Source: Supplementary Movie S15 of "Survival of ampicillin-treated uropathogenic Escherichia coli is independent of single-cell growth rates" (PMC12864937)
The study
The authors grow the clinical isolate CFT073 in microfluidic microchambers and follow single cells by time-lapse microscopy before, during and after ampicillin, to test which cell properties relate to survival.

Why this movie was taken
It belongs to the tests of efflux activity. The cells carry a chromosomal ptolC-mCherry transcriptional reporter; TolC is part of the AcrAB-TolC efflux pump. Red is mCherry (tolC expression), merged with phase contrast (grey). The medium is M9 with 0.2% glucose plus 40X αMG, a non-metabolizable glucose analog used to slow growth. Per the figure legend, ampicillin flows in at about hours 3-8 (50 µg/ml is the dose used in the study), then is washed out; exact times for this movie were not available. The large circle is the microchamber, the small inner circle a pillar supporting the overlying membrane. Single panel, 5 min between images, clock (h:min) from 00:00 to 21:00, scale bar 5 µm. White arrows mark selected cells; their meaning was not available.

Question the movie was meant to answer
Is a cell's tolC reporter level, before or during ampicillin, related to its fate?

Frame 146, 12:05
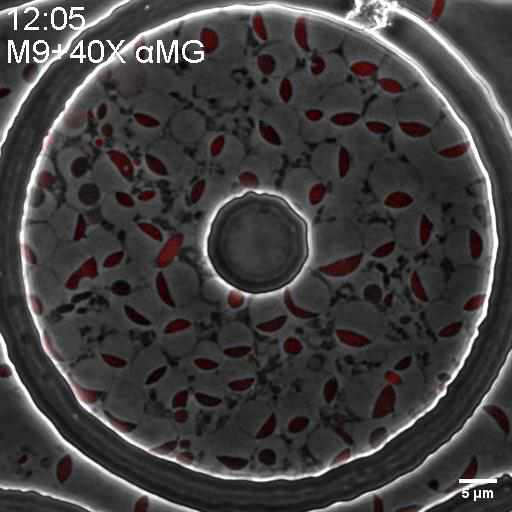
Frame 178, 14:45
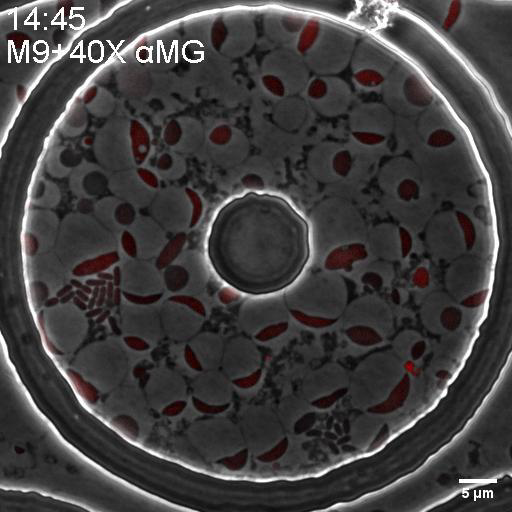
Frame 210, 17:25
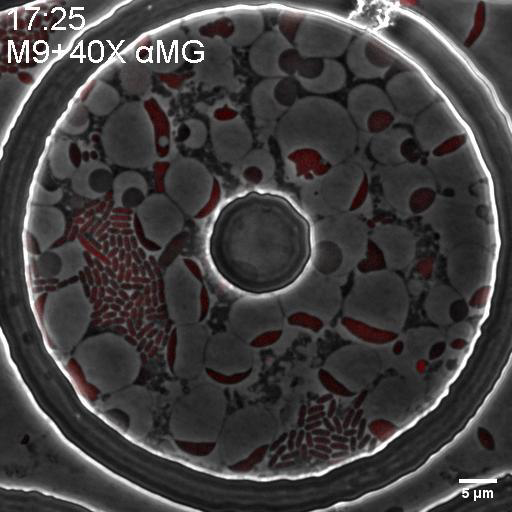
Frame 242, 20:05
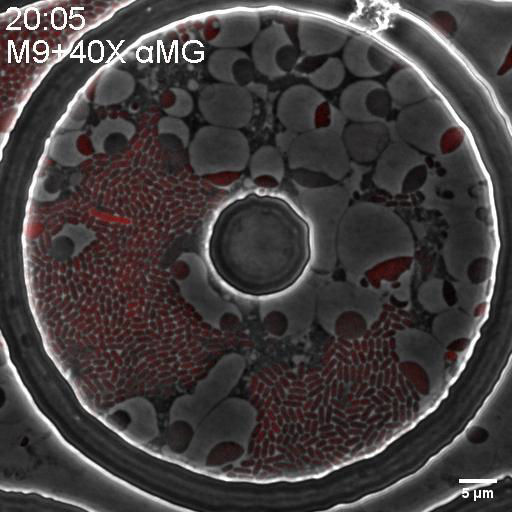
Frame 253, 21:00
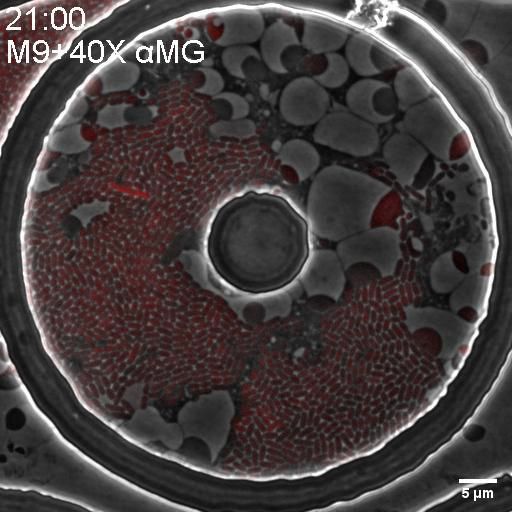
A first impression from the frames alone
A pale, mCherry-excluding vacuole-like compartment appears and grows inside a wall-damaged cell's cytoplasm. Seen: a small pale spot is visible inside the labelled cytoplasm at 12:00. One or two round, sharply bounded spots are present at 13:10-14:45, and by 15:00 a single larger one dominates. It sits near one end of the cell, lacks mCherry, and lasts until at least 18:35 while the cytoplasm stays strongly labelled and lengthens into a curved band. The notes do not mention it. Known: vacuoles have been described in artificially enlarged bacterial spheroplasts. Inference: inner membrane made in excess, or a periplasmic pocket, may invaginate and seal off, with two small compartments possibly fusing into one. The cell would then be adding and remodelling membrane hours after washout rather than only decaying. An inclusion or a gas- or fluid-filled hole through a flattened cell is possible.

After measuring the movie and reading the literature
Internal bubble grows in an ampicillin-damaged bacterium
Hours after ampicillin was washed out, two wall-damaged E. coli cells in one chamber each held a round, clear compartment that grew inside the cytoplasm, in one of them where a surface cleft had seemed to close; this resembles the vacuoles already known in giant E. coli spheroplasts.

The limits come first. This movie has no membrane dye, periplasmic marker or depth, so whether the compartment is membrane-bound and sealed cannot be tested. The claim rests on two cells in one movie, and the closing step on one.

Ampicillin leaves many of these bacteria as a dark crescent of cytoplasm pressed to one side of a swollen, pale envelope. In one of them, about two hours after the drug was withdrawn (08:15), a pale dot appears within the mCherry-labelled cytoplasm. It is uncertain at 10:20-10:35 and continuous from about 10:50, an hour before the first reader noticed it. It stays round and grows from about 0.5 um, near the optical limit, to 1.34 um by 18:45 (rho 0.96). Its mCherry signal falls to zero once it is large. It moves with the cell and is gone when the cell bursts between 18:45 and 18:50. Debris, focus change and compression do not explain this: phase alone shows it, and focus is steady.

One part of the original account is not supported. A second, smaller spot is visible from about 13:45 to 14:50, but it fades near the cell edge while keeping its distance from the first. No fusion is seen, although the main spot is slightly larger afterwards.

A second cell in the same chamber, not mentioned by the reader, says most about origin. At 16:35-17:05 it has an open notch beside a tail. By eye the notch narrows, a closed pale spot is in its place by about 18:05-18:20, and the spot then grows. This suggests a pocket of periplasm folding in. In the first cell a side lobe disappears shortly before the dot arises, but at another position, and closure is not seen. The spot is also brighter than the envelope interior, so matching content is not shown. A groove still open above or below is the main rival.

The event is uncommon: two cells, against about 20-45 labelled objects per frame. None of four other movies gave a clear example; only S13 and S14 were fair tests. Neither cell was seen to divide.

The source paper's searched text describes blebbing and L-form shapes but no internal compartment, and Figure 6b shows this movie without marking one. The phenomenon is known: giant E. coli spheroplasts form vacuoles with everted membrane, attributed to endocytosis, and Lelliottia spheroplasts make several small ones. What remains new is the setting and one time course consistent with cleft closure.

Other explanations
1. Groove or well still open to the periplasm above or below the flattened cell, closed only in 2D: about 0.14. For: no z information; the spot spans nearly the whole cell width late (frames 205-226). Against: stays round and grows for 8 h while the cell changes shape.
2. Phase-bright granule or lipid/polymer inclusion: about 0.03. For: brighter than the envelope interior. Against: cell 2 links it to a surface cleft; final size 1.3 um.
3. Gas bubble: about 0.02. For: the same brightness. Against: slow growth over hours; no strong optical edge.
4. Debris or bead over the cell: under 0.02. Against: grows, tracks the cell, replaces red, and is gone when the cell bursts.
5. Focus, compression or display artefact: under 0.01. Focus steady at 174-189; phase stands without red.
As an account of the growth, fusion of two compartments: about 0.1. The second spot fades near the edge without approaching the first, but the diameter step at 180-181 keeps it from being excluded.

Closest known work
Nearest: PMC7582836 (opened by passages), review: enlarged bacterial protoplasts/spheroplasts have cytoplasmic vacuoles; in E. coli and B. subtilis their membrane is everted, "strongly suggesting" endocytosis of the plasma membrane, citing Kuroda 1998 (not opened). Same: species, wall inhibition, round vacuole in the cytoplasm. Left as new: a clinical isolate hours after drug removal, and one time course in which a cleft appears to close first.
PMC7264237 (opened by passages): Lelliottia amnigena spheroplasts with a large periplasm and several small DNA-free, FM4-64-bounded vacuoles, more as the plasma membrane expands; needle-released solution is taken up by invagination. Differs: another species; endocytosis provoked.
PMC7991099 (opened by passages): E. coli L-form conversion and reversion under low ceilings with a vast periplasm; no internal vacuole in the passages found.
PMC6463199 (searched): E. coli giant protoplast regeneration; only the Kuroda reference matched.
PMC3368840, PMC5123018 (openings only): Listeria L-form internal vesicles, including by invagination, that act as progeny.
PMC10602287 (opening only): V. cholerae spheroplasts eliminate excess periplasm on recovery.

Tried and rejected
Fusion of two compartments: no approach or merger; the small one faded (not fully excluded). Focus jump as the source: focus metric flat. Automated hole screen on S13 and S14: the hits inspected were gaps between fragments or open bays; the same screen recovers both known cases in the main movie. Third main-movie hit (185-192): rejected. Any tie to survival: cell 1 bursts and cell 2 is lost from view, neither with visible division; n = 2, so nothing is concluded. Not run: reporter level as a cause, and a measured width of cell 2's notch.

